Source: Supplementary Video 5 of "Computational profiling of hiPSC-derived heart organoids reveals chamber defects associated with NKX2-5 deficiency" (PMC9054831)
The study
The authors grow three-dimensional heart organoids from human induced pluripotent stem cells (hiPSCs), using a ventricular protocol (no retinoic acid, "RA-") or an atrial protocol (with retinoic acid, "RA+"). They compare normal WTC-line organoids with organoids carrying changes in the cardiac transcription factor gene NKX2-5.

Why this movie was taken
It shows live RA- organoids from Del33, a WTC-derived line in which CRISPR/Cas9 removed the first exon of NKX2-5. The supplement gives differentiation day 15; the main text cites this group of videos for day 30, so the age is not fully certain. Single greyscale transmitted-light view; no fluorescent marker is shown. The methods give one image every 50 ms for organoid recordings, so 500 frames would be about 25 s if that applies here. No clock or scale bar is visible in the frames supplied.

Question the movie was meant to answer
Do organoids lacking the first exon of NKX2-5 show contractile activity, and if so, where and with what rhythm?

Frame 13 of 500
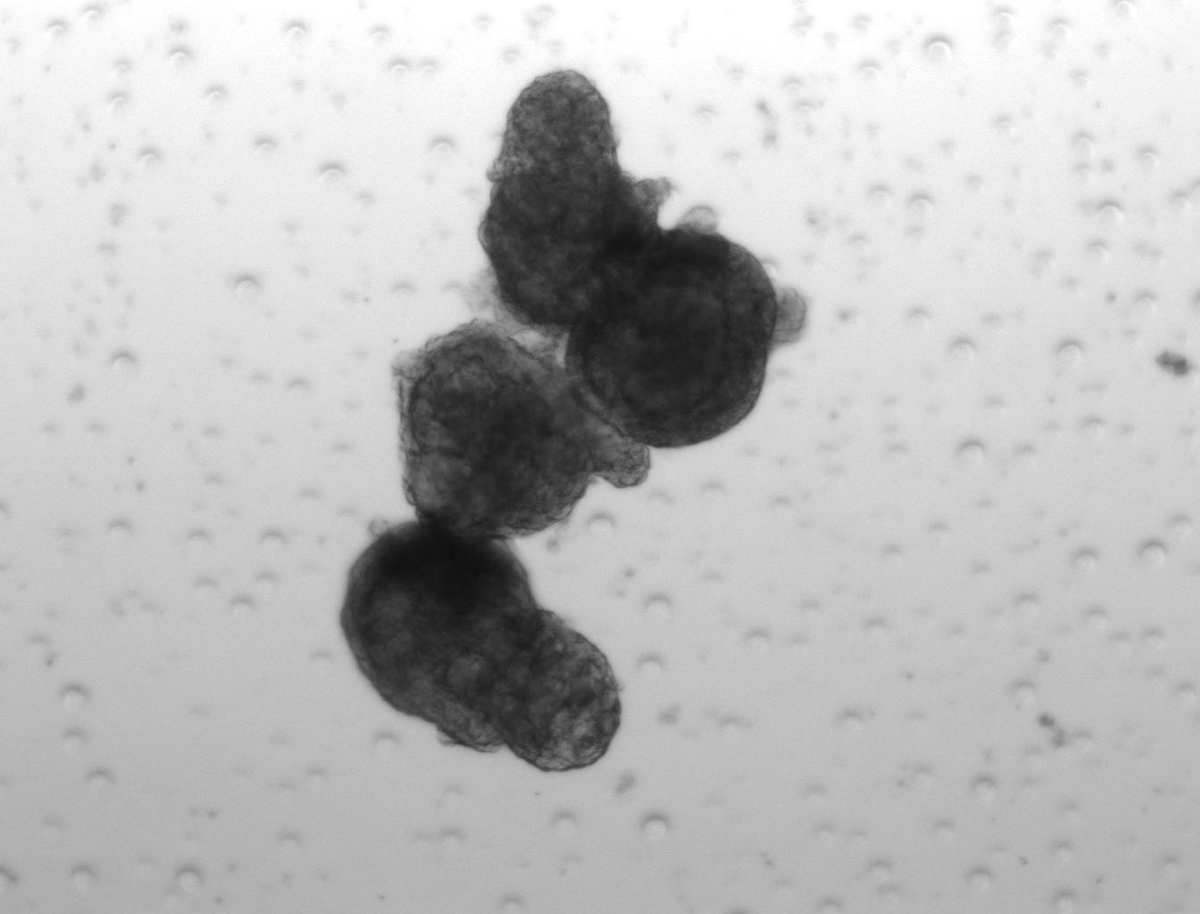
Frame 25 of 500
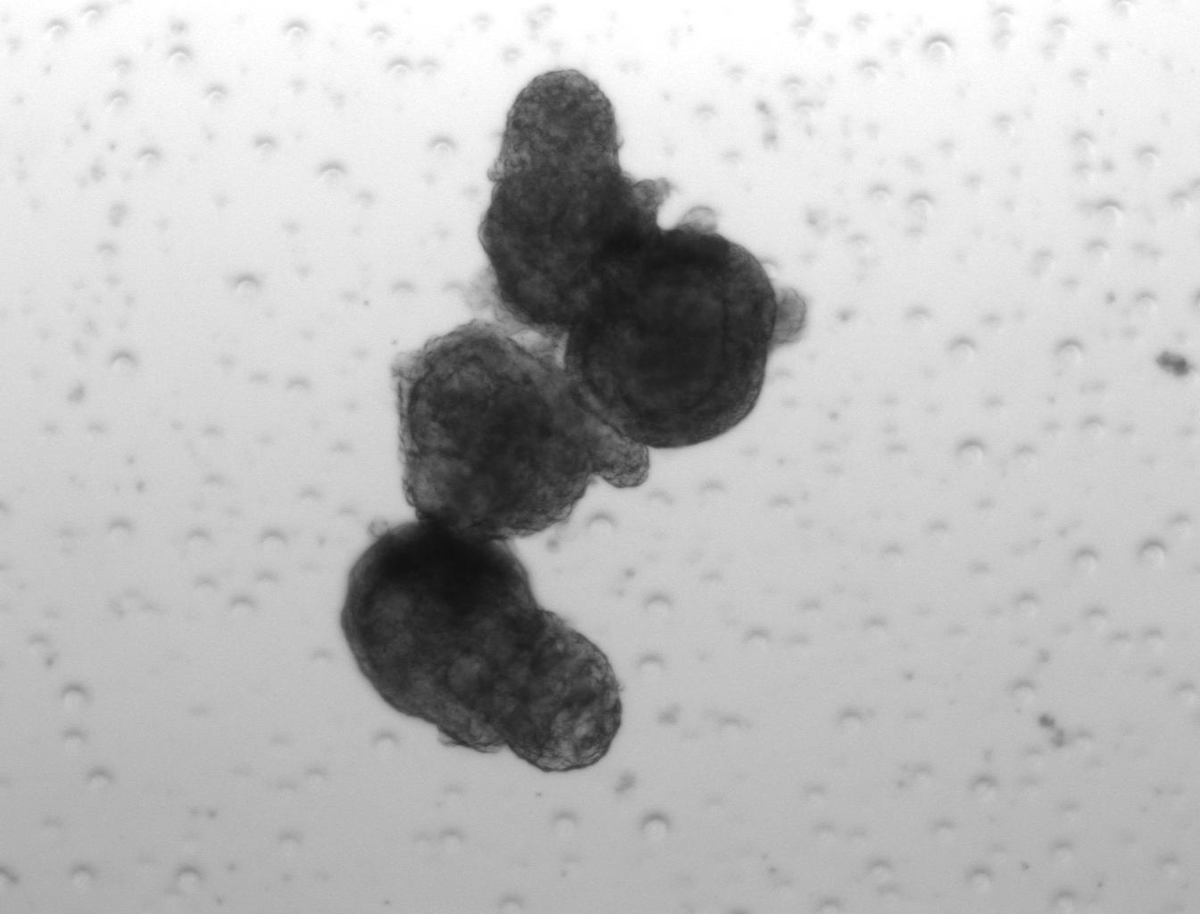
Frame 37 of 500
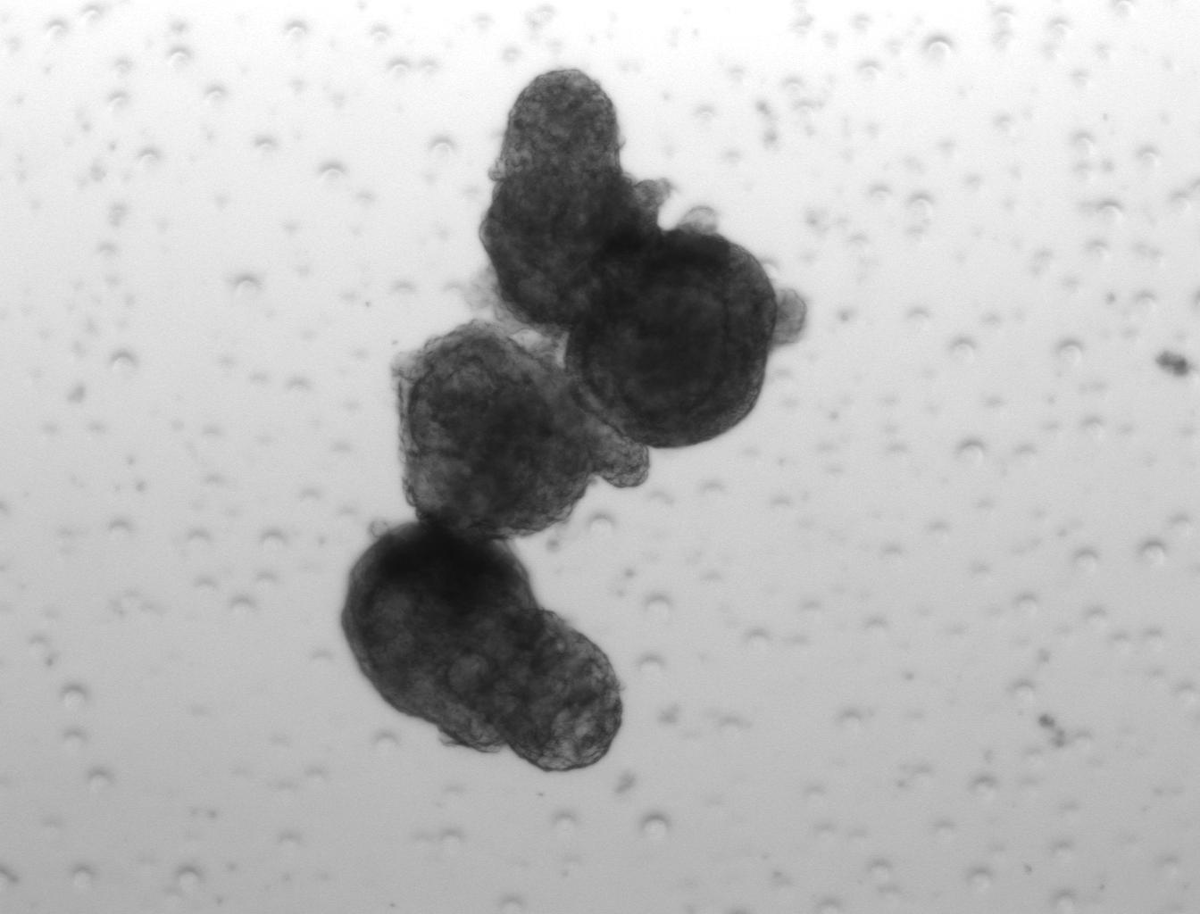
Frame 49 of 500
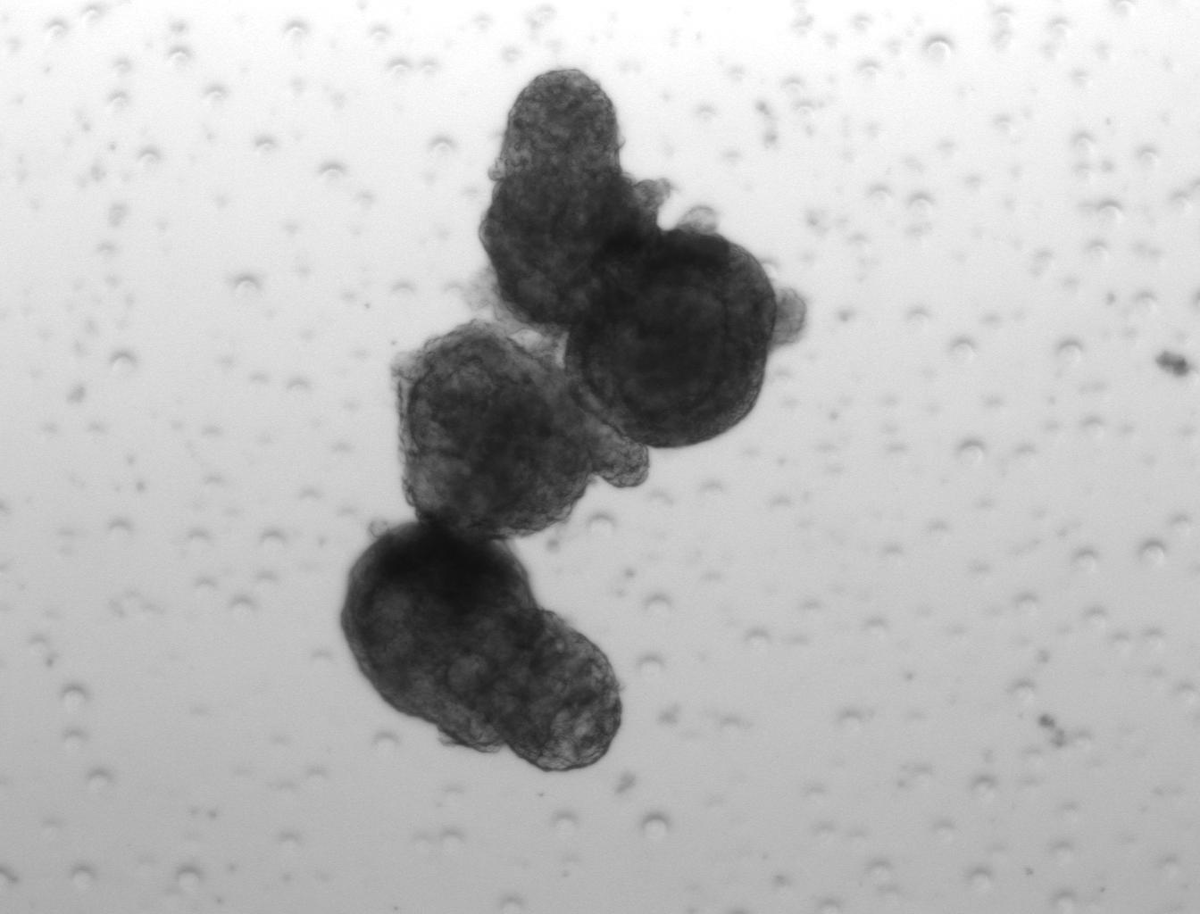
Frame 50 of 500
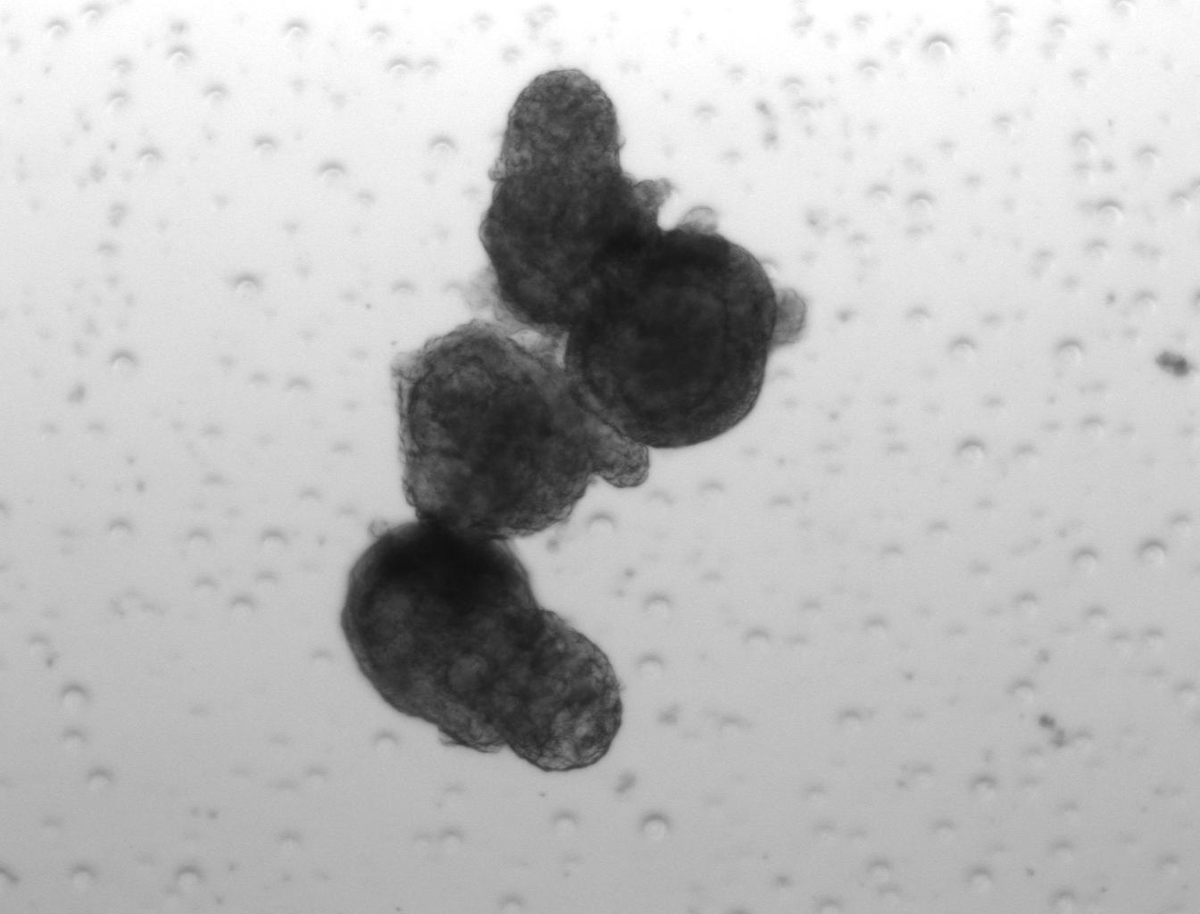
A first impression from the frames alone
The swing's delay after a lobe beat depends on recovery time, with two dropped responses, resembling Wenckebach-type conduction. The notes give lobe onsets at 13, 60, 107, 156, 204, 250, 296, 343, 393, 441 and 488, and swings at 6, 66, 118, 168, 215, 278, 348, 398, 451 and 497. For each lobe beat I paired the time since the previous swing with the delay to the next swing. In frames these are 65→5, 54→6, 45→5, 43→10, 41→11, 38→12, 37→9, 36→11, 35→28. At the two shortest recoveries, 18 (beat 296) and 7 (beat 13), no swing followed that beat. So delays are short after long rest, longer after short rest, and the response is lost when the swinging tissue has just fired; after each loss the delay resets to 5-6 frames. Swing intervals lie at 46-53 frames, near the lobe's 47.5, except for 60, 63 and 70 around the two losses. This looks like weak coupling with phase slips more than simple drift, and the notes describe the varying delay but not its dependence on recovery. NKX2-5 mutations are known to cause conduction block in people, which makes it relevant, but no WTC comparison is shown. Caution: two independent rhythms also give shorter delays after longer recovery, because recovery plus delay equals the swing interval; only about 10 swings are available.

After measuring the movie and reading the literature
Touching heart organoids may nudge each other's beats
In one clump of touching mutant heart organoids, at least three parts beat at their own pace, and the timing suggests, but does not prove, that one regular part shifts its neighbours' next beats, more like weakly coupled pacemakers than a conduction block.

The decisive tests (voltage or calcium mapping across the seams, pacing, cutting, gap-junction block) cannot be done on this film, and several timing tests were borderline or negative. What follows concerns one clump.

The clump holds several parts that contract at different times. The upper lobe beats regularly (11 beats, 46-50 frames apart). A slower rocking of the elongated, rounded and lower organoids occurs 10 times, 46-70 frames apart. Tracking reproduces the reader's times to about two frames. The swing at 278 occurs in lobe rest with the usual displacement map, so it is not recoil. Background is still and no frames are exact repeats. The observation is confirmed.

The reader's main argument fails: delay falls with recovery (rho -0.82), but independent rhythms give -0.83. Other tests are mixed. For coupling, 8 of 10 swings fall 5-12 frames after a lobe beat (window P=0.002-0.017), and 3 of 10 lobe beats lack a prompt swing against 7.8 expected (P=0.003, post hoc). Against, swing interval does not clearly depend on lobe phase (P=0.06, 0.10, 0.21; 0.02 in one split), and vector strength gives P=0.04-0.09.

A small bleb on the rounded organoid gives firmer but post hoc support. A lobe beat 3-7 frames into its cycle leaves the interval at 37-38 (3 of 3); at 14-17 it is 41-43 (2 of 2); at 21-24 it is 29 (3 of 3), and the next interval is normal (P=0.002-0.005). A rigid-shift surrogate was not significant (P=0.16), swing phase also predicts the interval (P=0.024), and two of the three short intervals coincide with a swing. Frames show the bleb itself changing position.

This delay-then-advance pattern resembles phase response curves of paced human cardiac spheroids (PMC12900431, opened). Weakly coupled pacemakers fit best (about 60%); independent rhythms remain possible (25%); Wenckebach block of a passive follower is less likely (10%), since delays plateau and propagation was not measured. Whether contact acts electrically or by pulling is untested; spheroids can synchronise mechanically (PMC8313529, opened).

The lost responses repeat in 0 of 5 other movies, most of them unsuitable. A PM28 bud follows 1:1; wild-type neighbours move together but also show a second component. No NKX2-5 claim is possible.

The paper's Fig. 8 and the keyword passages report percent beating, rates and calcium transients, not regional timing; Supplementary Figs 1 and 12 were read only as legends. What remains is a candidate spontaneous case of known behaviour.

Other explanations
(1) Independent rhythms with a jittery swing and bleb, about 25%. For: reproduces the delay-recovery slope (P=0.55), several phase tests are not significant, rigid-shift surrogate 0.16 for the bleb; the lower organoid has its own rhythm (about 13, 82, 166, 230, 314, 395, 460). Against: swing clustering (P=0.002-0.05 in most nulls) and the ordered bleb intervals (P=0.002-0.005).
(2) Wenckebach-type block of a passive follower, about 10%. For: delays 6, 11, 12, 11, 28, lost, 5, 5, 10, 9. Against: they plateau at 11-12 rather than lengthen; in 8 beats after the slip and before the end no loss is preceded by steady lengthening; swing 278 is more simply a spontaneous beat; the 'loss' at beat 13 comes 7 frames after a swing. Propagation is untested.
(3) Passive recoil or floating of the clump, under 3%: swing 278 and swing 6 have no lobe beat close before them.
(4) Tracking or decoding artefact, under 3%: events appear in raw traces of several regions with still background. Overlap of swing and bleb motion does affect bleb onsets at 67 and 398.
(5) A specific NKX2-5 effect: untested. One Del33 RA- clump; the WTC RA- movie also shows more than one motion component.

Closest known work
Nearest, opened: PMC12900431: phase response curves in 6 hiPSC-cardiomyocyte spheroids paced through a coupled light-sensitive spheroid. Same: early stimuli do nothing or prolong, late ones shorten, with a sharp switch; N:M locking. Different: deliberate stimulation, voltage readout, no NKX2-5 mutation. What is left as new is only a candidate spontaneous example among touching Del33 organoids, from one clump.
Opened: PMC8313529: pairs of hiPSC cardiac spheroids synchronise under compression, probably mechanically; irregular stretches occur. Differs: imposed compression, plain spheroids.
Opened by keyword: PMC10487652: NKX2-5 knockout hiPSC cardiac cells with changed connexins and contraction; the passages read give no timing between clusters.
Not opened, search openings only: PMC4001877 (Nkx2-5+/- mouse AV node), PMC5929561 (spheroid fusion), PMC8178324 (cluster synchrony).

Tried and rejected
Delay-recovery plot as evidence: rejected (null median -0.83 vs -0.82). Effect of swing or bleb on lobe intervals: none seen (P=0.34, 0.45). Swing intervals by bleb phase: none seen (P=0.69). Swing as driver of the bleb: P=0.024, not excluded; I favour the lobe because swing 278 at bleb phase 27 left the interval at 38 and the bleb fired at 212 before the swing at 215. Rigid-shift surrogate for the bleb P=0.16: it is a weak test for two near-periodic trains because a shift keeps their mutual pattern, but it went against the reading. Automatic onset detection failed in videos 3 and 4 for several components, so those times are by eye. Last bleb beat (473, lobe at 488) is cut off by the end of the film.

